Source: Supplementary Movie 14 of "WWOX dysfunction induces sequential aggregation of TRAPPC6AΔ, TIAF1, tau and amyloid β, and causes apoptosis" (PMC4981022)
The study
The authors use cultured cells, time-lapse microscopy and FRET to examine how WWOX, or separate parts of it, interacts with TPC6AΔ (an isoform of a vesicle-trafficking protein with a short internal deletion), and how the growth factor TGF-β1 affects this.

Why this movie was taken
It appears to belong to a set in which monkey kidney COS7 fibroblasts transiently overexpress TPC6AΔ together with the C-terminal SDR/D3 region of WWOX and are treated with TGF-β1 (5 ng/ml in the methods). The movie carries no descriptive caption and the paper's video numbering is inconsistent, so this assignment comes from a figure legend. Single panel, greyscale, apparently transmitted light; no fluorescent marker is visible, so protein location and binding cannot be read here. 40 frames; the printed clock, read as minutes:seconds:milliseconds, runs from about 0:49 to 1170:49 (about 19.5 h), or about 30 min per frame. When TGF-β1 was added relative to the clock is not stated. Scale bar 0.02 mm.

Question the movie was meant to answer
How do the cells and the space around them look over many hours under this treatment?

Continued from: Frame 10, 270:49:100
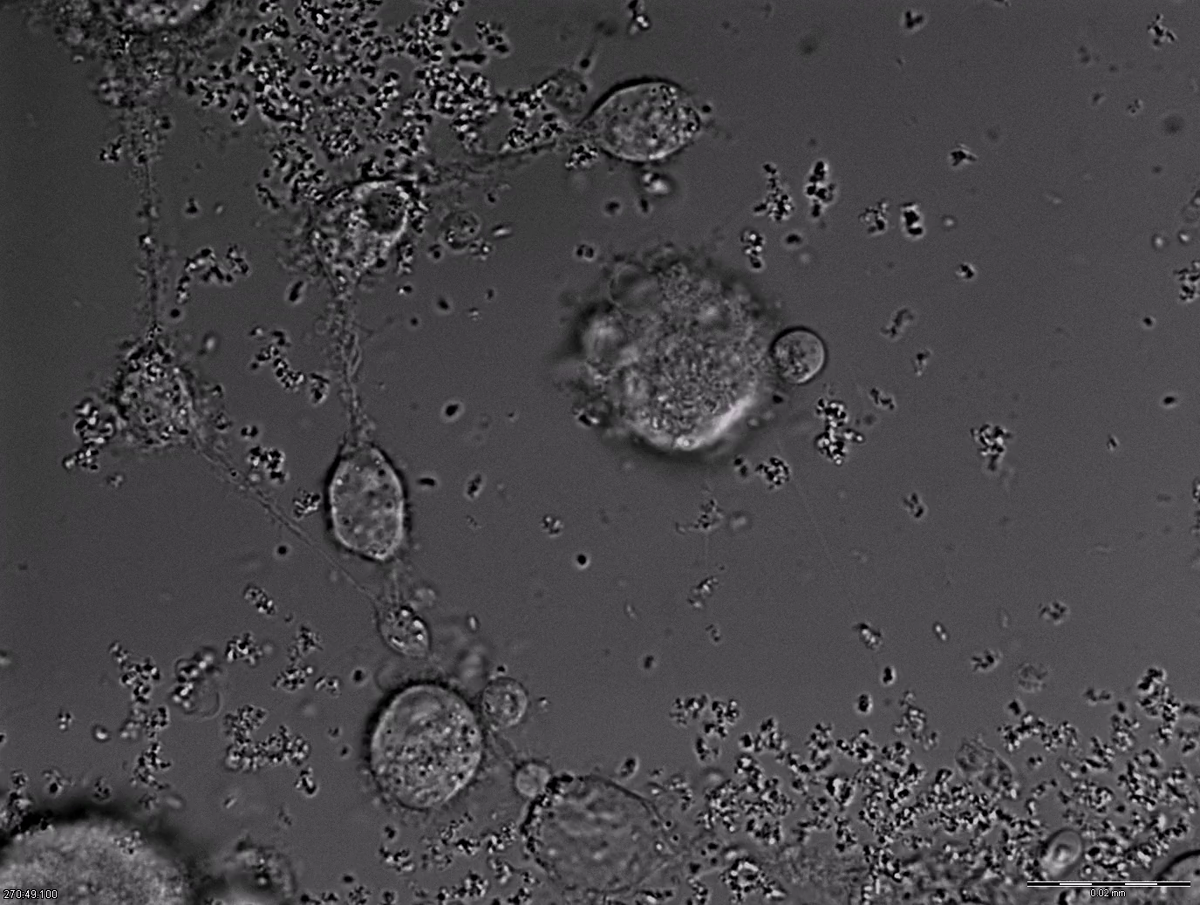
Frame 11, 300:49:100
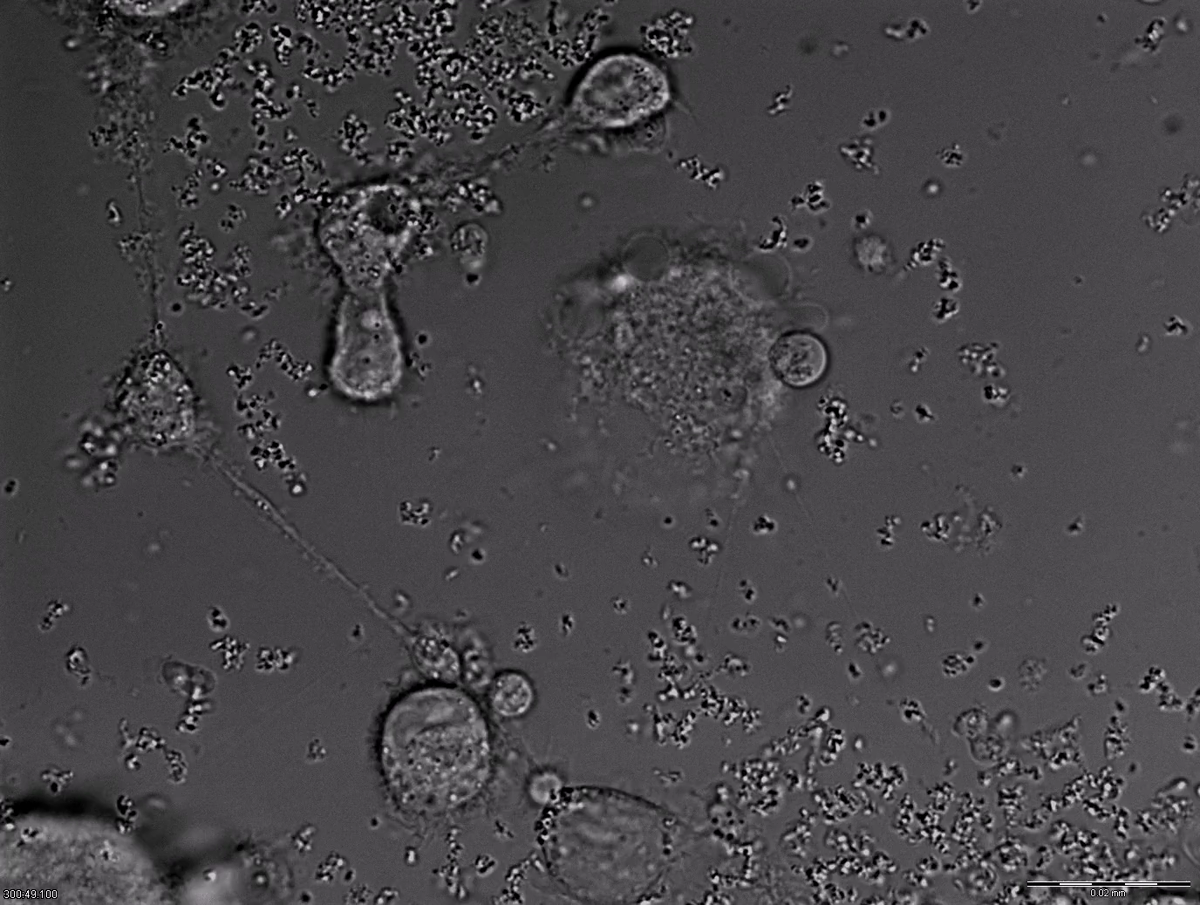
The central cell has probably lysed, which turns the earlier uncertainty about stress or mitotic arrest strongly toward death. About 3.5 hours after rounding, its thick, refractile outline has given way to a low, coarse granular mass with a ragged margin, bordered by clear, thin-walled blisters up to about 6 µm wide. A permeable membrane would let soluble cytoplasm dilute away, leaving organelles and skeleton and removing the refractive contrast. The fluorescence of the same field (Supplementary Movie 13) agrees: this cell lost about 40% of its signal in this half hour, keeping the rest in the granular core and in three blisters. This fits necrosis, primary or following apoptosis. The small round body beside it stays sharply bounded and carries no distinct signal, so it is probably a separate vesicle or fragment and not a bleb of this cell.

The spindle cell keeps a smooth, intact edge. It has been hauled about 20 µm upward as its stalk shortened, and now abuts the vacuolated cell. Contraction with the lower anchor gone probably explains this; contact does not show fusion. The small swelling on the left cell's strand, now thicker, has reached the lower round cell.

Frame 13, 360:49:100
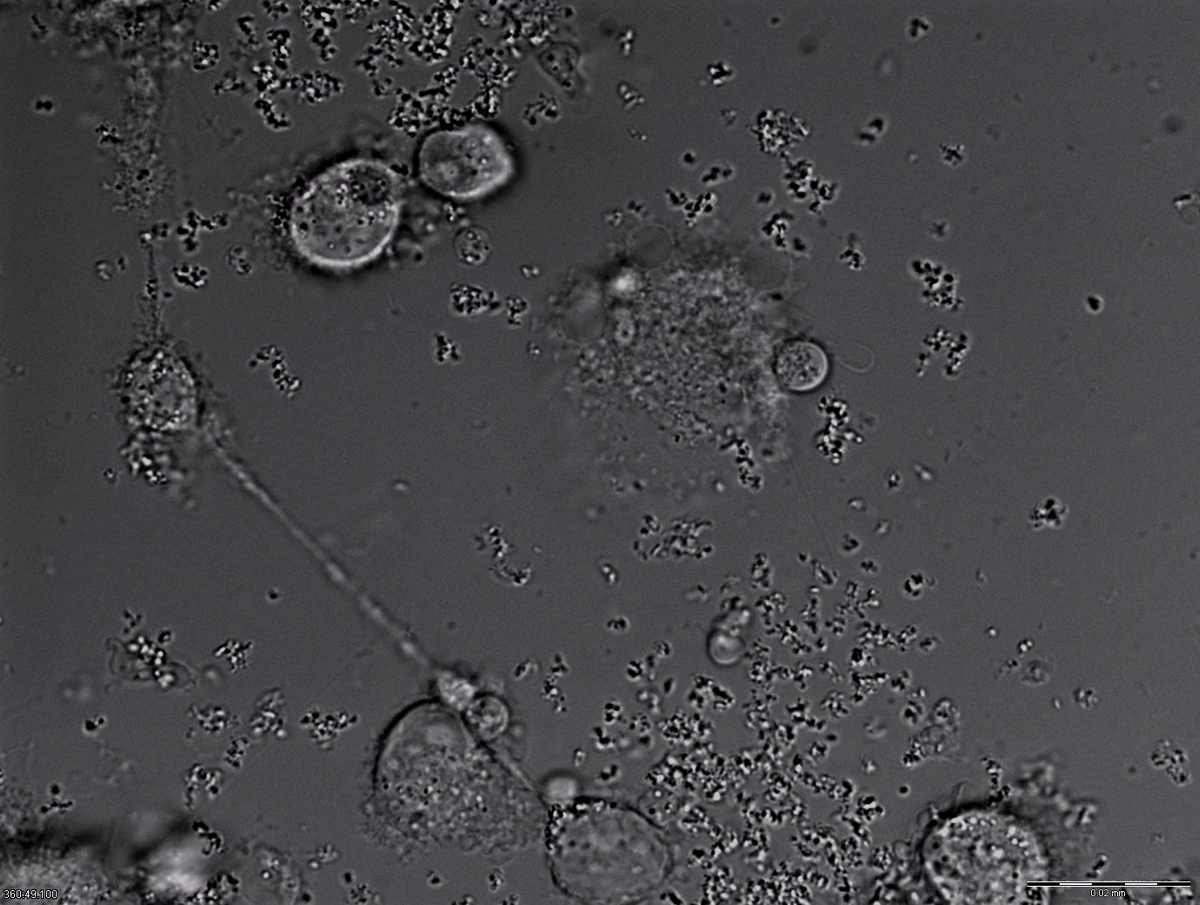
The vacuolated cell and the spindle below it have drawn together into one smooth sphere about 14 µm across. The join was a narrowing waist, and most of the merging came within the first half hour with no boundary left behind, so they were probably two lobes of one contracting cell rather than the separate cells I described; fusion cannot be excluded. A neighbour to the upper right travelled about 20 µm toward it, mostly in that same half hour, as their connecting strand shortened, which fits detachment followed by reeling in.

The lower round cell has broadened to about 22 µm, with a granular, ragged skirt on one side but a sharp opposite edge. Its texture resembles the central remnant, but it keeps its tagged protein, with a sharp nuclear shadow, in the fluorescence of the same field. Its membrane is therefore probably intact, and partial respreading is the better reading.

That central remnant shows no recovery over an hour, supporting lysis, and a thin, finger-like membrane loop now reaches out past the round body beside it. A rounded, fringed cell has arrived from the right, moving about 25 µm in half an hour; drift or tension could carry it.

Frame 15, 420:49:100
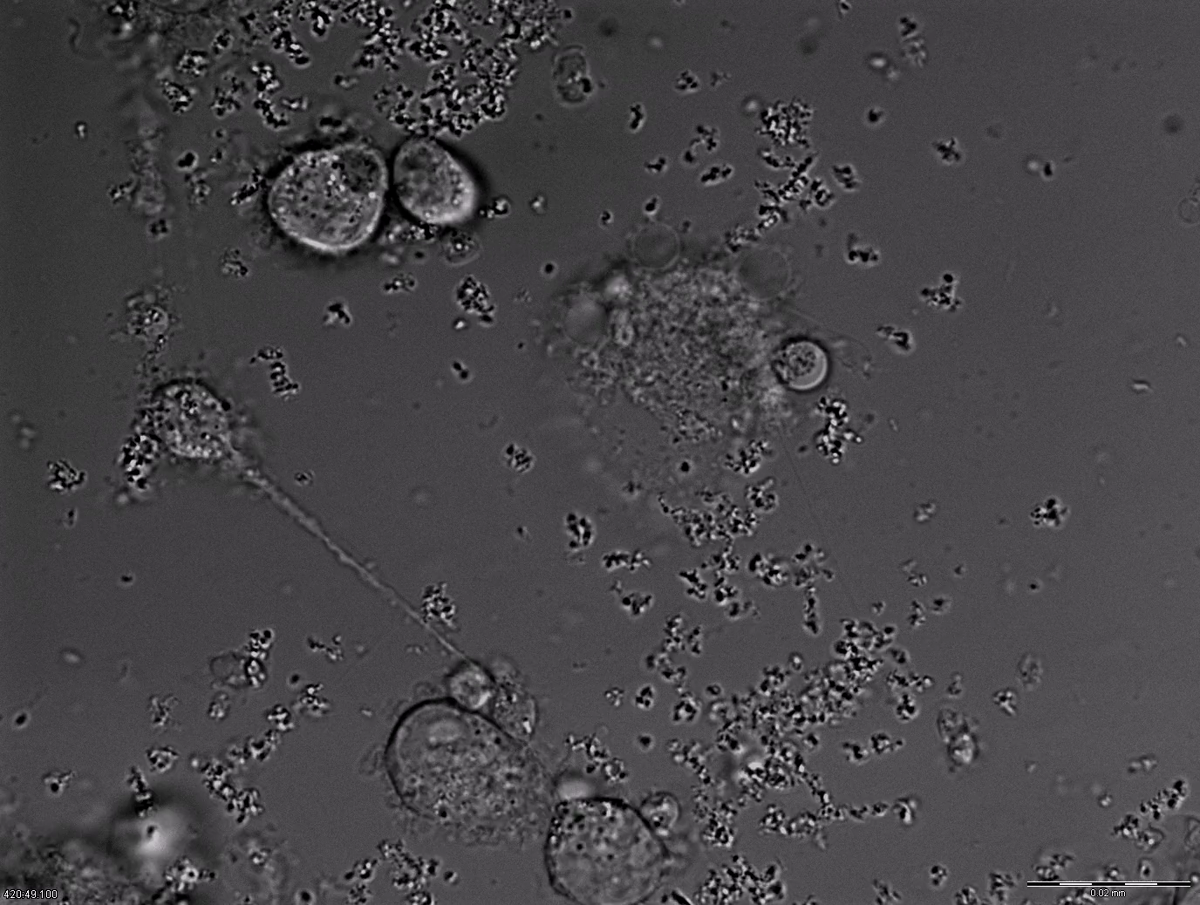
The left granular cell has lost its upper tether and is being pulled along the one strand still holding it. The granular column above it was intact for the first half hour, then broke, leaving a detached fragment. Most of the cell's roughly 5 µm slide toward the lower round cell came after that break, while the strand shortened by a few micrometres. This fits unbalanced tension, probably from actomyosin contraction or elastic recoil, more than directed migration.

The vacuolated cell and its neighbour now press together with flattened faces but keep a clear boundary, so they show no fusion.

The lower round cell became more compact, then regained its ragged skirt. Such reversals are what a living cell with fluctuating spreading would show, with some focus contribution. The cell beside it now carries a rounded body about 5 µm across, possibly a bleb.

The fringed cell at lower right disappeared in the second half hour without leaving a lysed remnant, so detachment is likely. The central remnant still shows no recovery.

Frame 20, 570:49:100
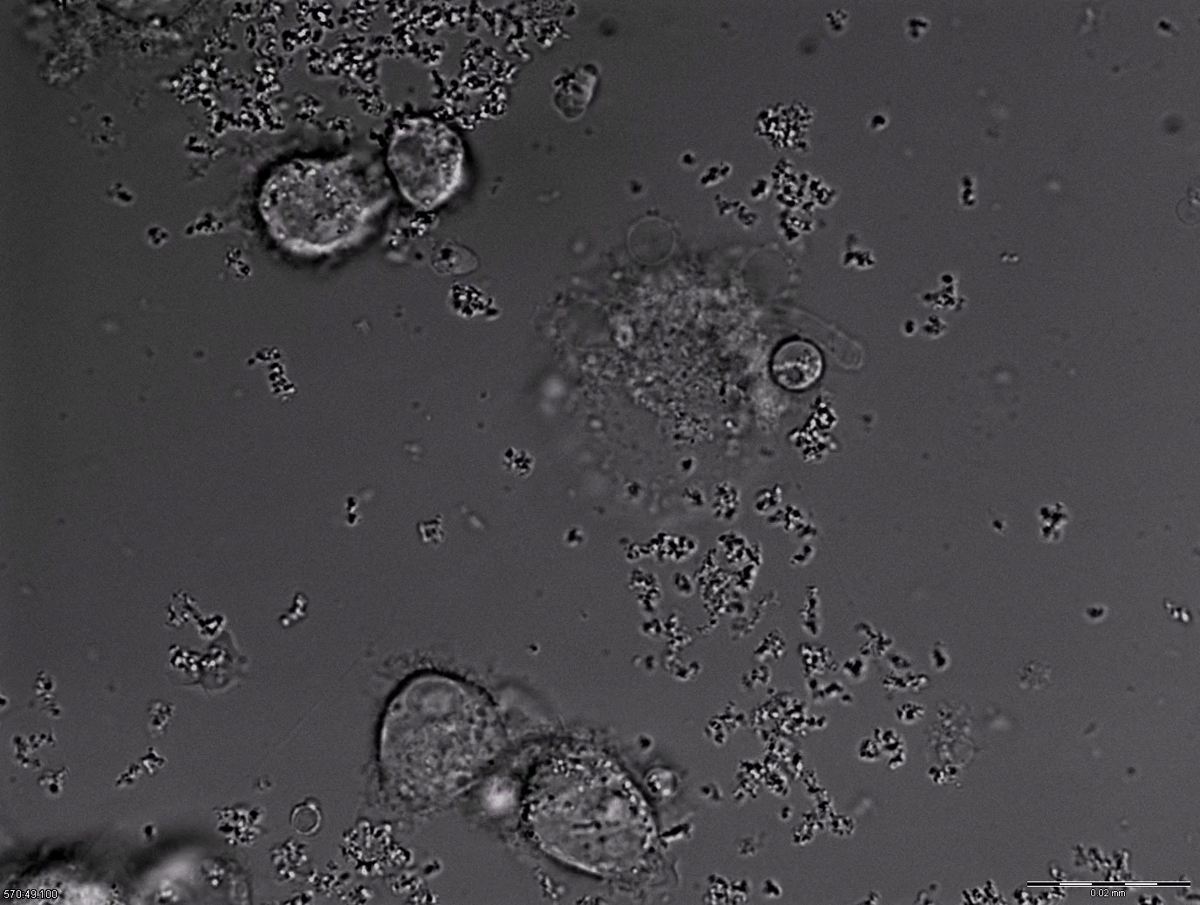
The left granular cell has lost its last anchorage, completing the slide seen earlier. Its strand shortened from roughly 38 to 21 µm in the first half hour. In the next, the cell arrived beside the lower round cell as a compact sphere with no strand visible, and half an hour later it was gone. No lysed remnant stays behind, so it probably detached and floated off; the accelerating pull fits actomyosin contraction or elastic recoil.

The lower round cell survives with a sharper edge and a nucleus holding probable nucleoli, which supports an intact interphase cell; its tagged protein is still increasing in the fluorescence of the same field. Its neighbour has become oval and now almost touches it.

The vacuolated cell lost its distinct vacuole about midway and turned coarser, parting from its companion except for a drawn-out neck, so adhesion outlasted their flattened contact. Stress is likely, death unproven.

The central remnant shows no recovery. Its finger-like membrane loop is now sharply outlined, and the small round body beside it has cleared inside. As that body lacks the remnant's fluorescence, it is probably a swelling vesicle or fragment from another cell.

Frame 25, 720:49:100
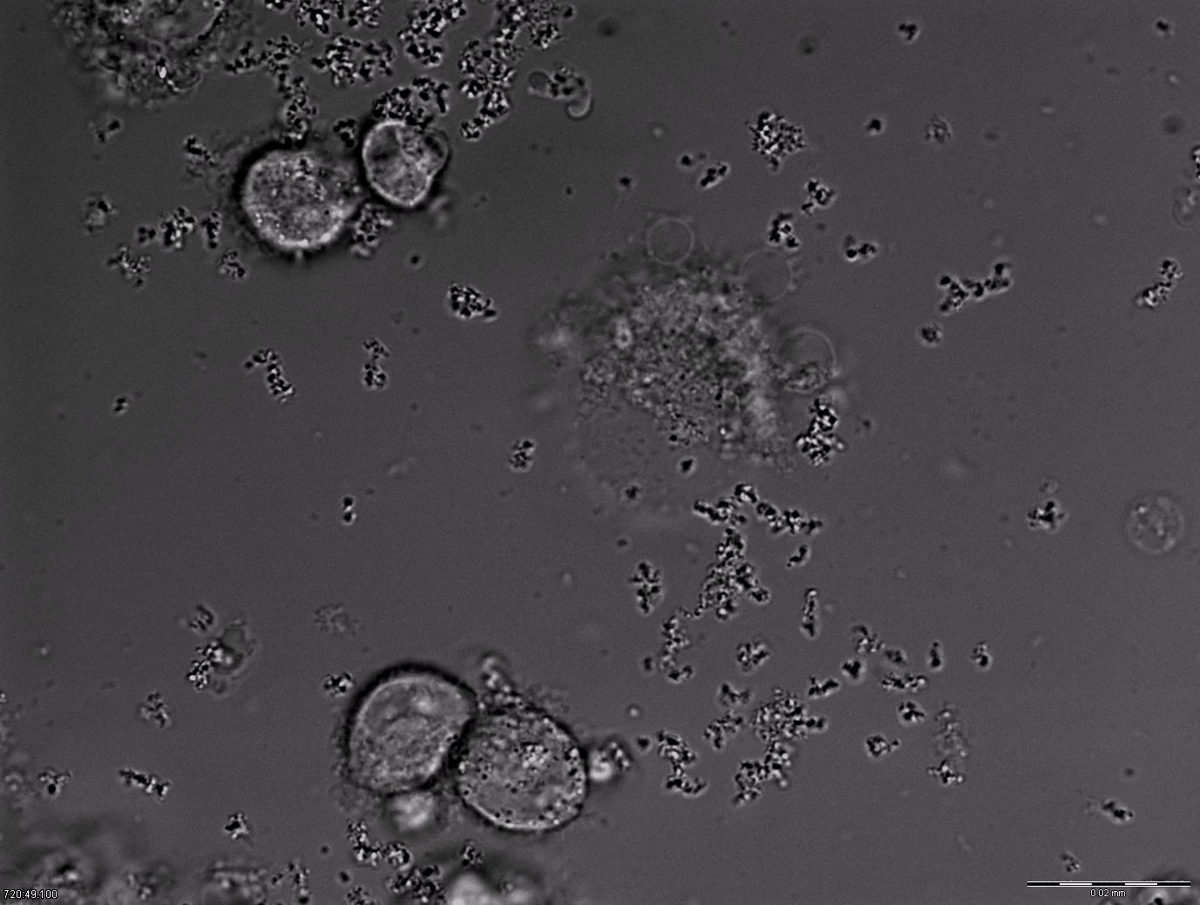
The two surviving lower cells have drawn into close contact, while membrane-bound debris beside the dead central cell keeps failing. The right-hand lower cell did most of the travelling, about 9 µm toward its neighbour, and rounded from an oval as it came. Loss of its outer attachments with continued cortical contraction probably explains this, helped by cell-cell adhesion. A boundary persists, so there is no evidence of fusion. The left cell alternately rounded and elongated but kept a sharp edge and probable nucleoli, so its membrane is probably intact.

The small round body beside the central remnant stayed sharply bounded for two hours, then within half an hour gave way to a thin-walled blister with granular residue. That fits rupture of a swollen vesicle or fragment, although detachment is possible.

The upper vacuolated cell has withdrawn its neck and become rounder, while its companion bulges on one side, possibly blebbing. A large rounded cell carrying a patch of granules swept along the lower margin, moving roughly 25 µm in half an hour before slowing and sinking mostly out of view as a blurred patch, probably adrift or loosely attached.

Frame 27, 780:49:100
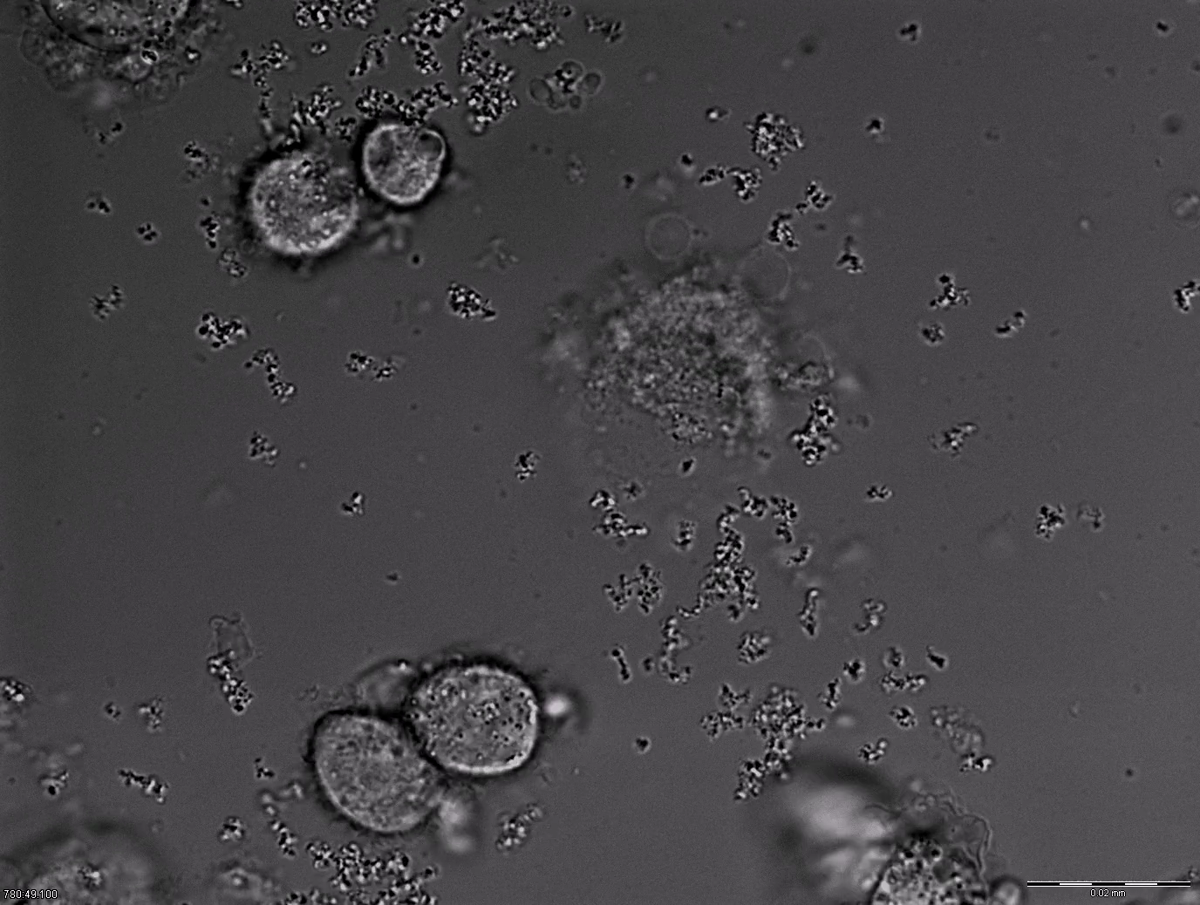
The two lower cells have swung around each other as a cohesive pair, so their mutual adhesion now outlasts most of their hold on the substrate. The line joining them turned by roughly 50°, mostly in the first half hour, while the contact face persisted. The rounded body on the left cell turned with the pair. A few remaining tethers pulling off-centre, or medium movement, could drive this more readily than crawling. The left cell's nucleoli are no longer distinct, weakening my evidence that it is healthy, though rolling could hide them. A thin-walled bulge now sits beside their junction, probably a bleb.

The upper companion has withdrawn its side bulge, suggesting a reversible bleb and a still-contractile cortex.

A coarse granular cell has travelled about 30 µm along the lower edge in half an hour, wrapped in a loose, wavy film, with a blurred body keeping pace. It is probably a damaged, detached cell with billowing membrane, and may be the one that passed earlier in the opposite direction, which would suit passive to-and-fro drift. Nearby granule clusters largely stayed put. The central remnant shows no recovery.

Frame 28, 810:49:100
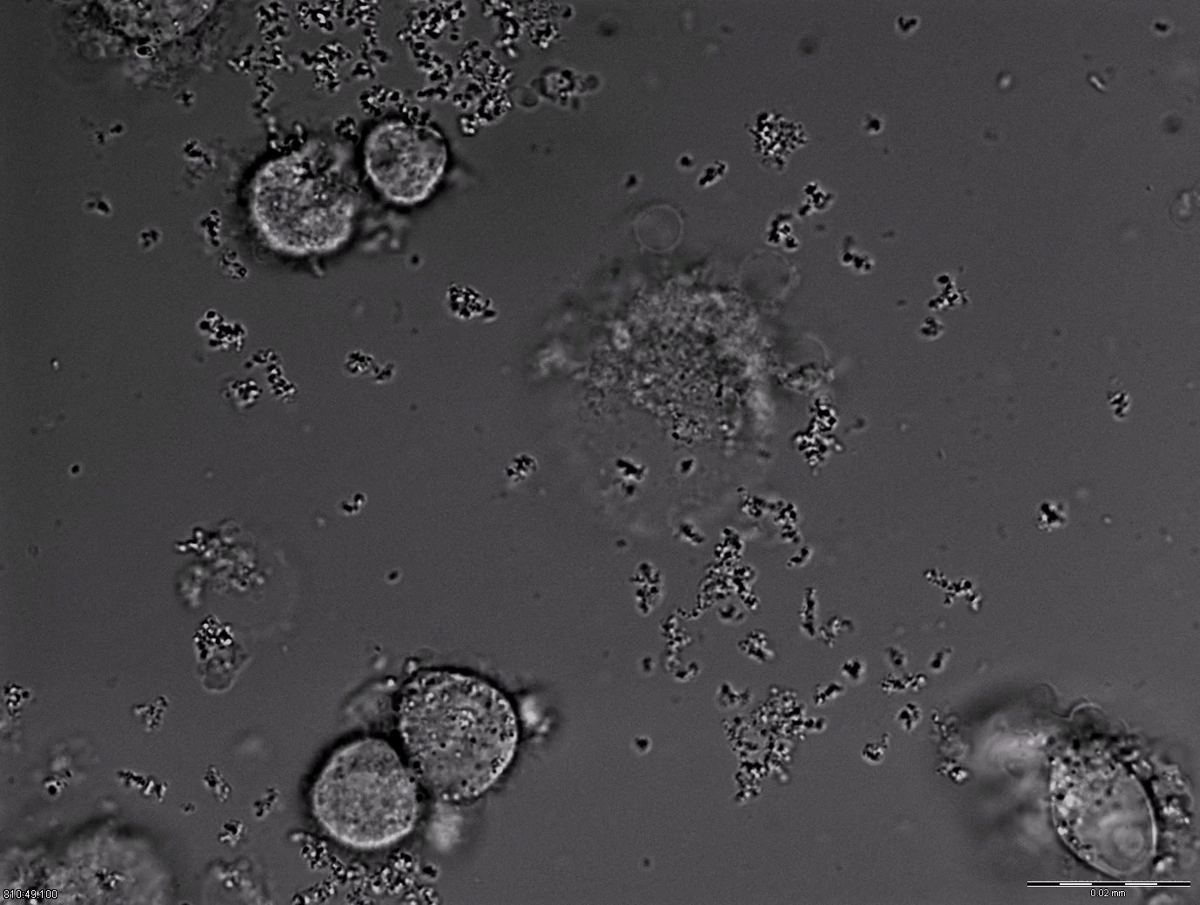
The damaged cell at the lower edge is still adrift, and its internal disorganisation now shows. It moved another 20 µm or so up and to the right, and its blurred companion kept nearly the same spacing, so the two are probably physically joined, or lobes of one cell at different heights. A sharply outlined oval, about 13 by 18 µm, holds granules to one side and a clearer area on the other, while coarse granules lie outside it beneath the wavy film. It could be a swollen nucleus, a large vacuole or a shrunken cell body inside loosened membrane; integrity cannot be judged.

The lower pair has almost stopped turning but keeps its contact face, so adhesion persists. The left cell has become smaller and rounder, through contraction or a change in its orientation.

To their upper left, a thin-walled, granule-bearing ghost has appeared on bare ground just above a smaller granule-bearing sac that was already there. Drifting membrane from a lysed cell is likely, and it shows that some granular material travels with membrane. The central remnant shows no recovery.

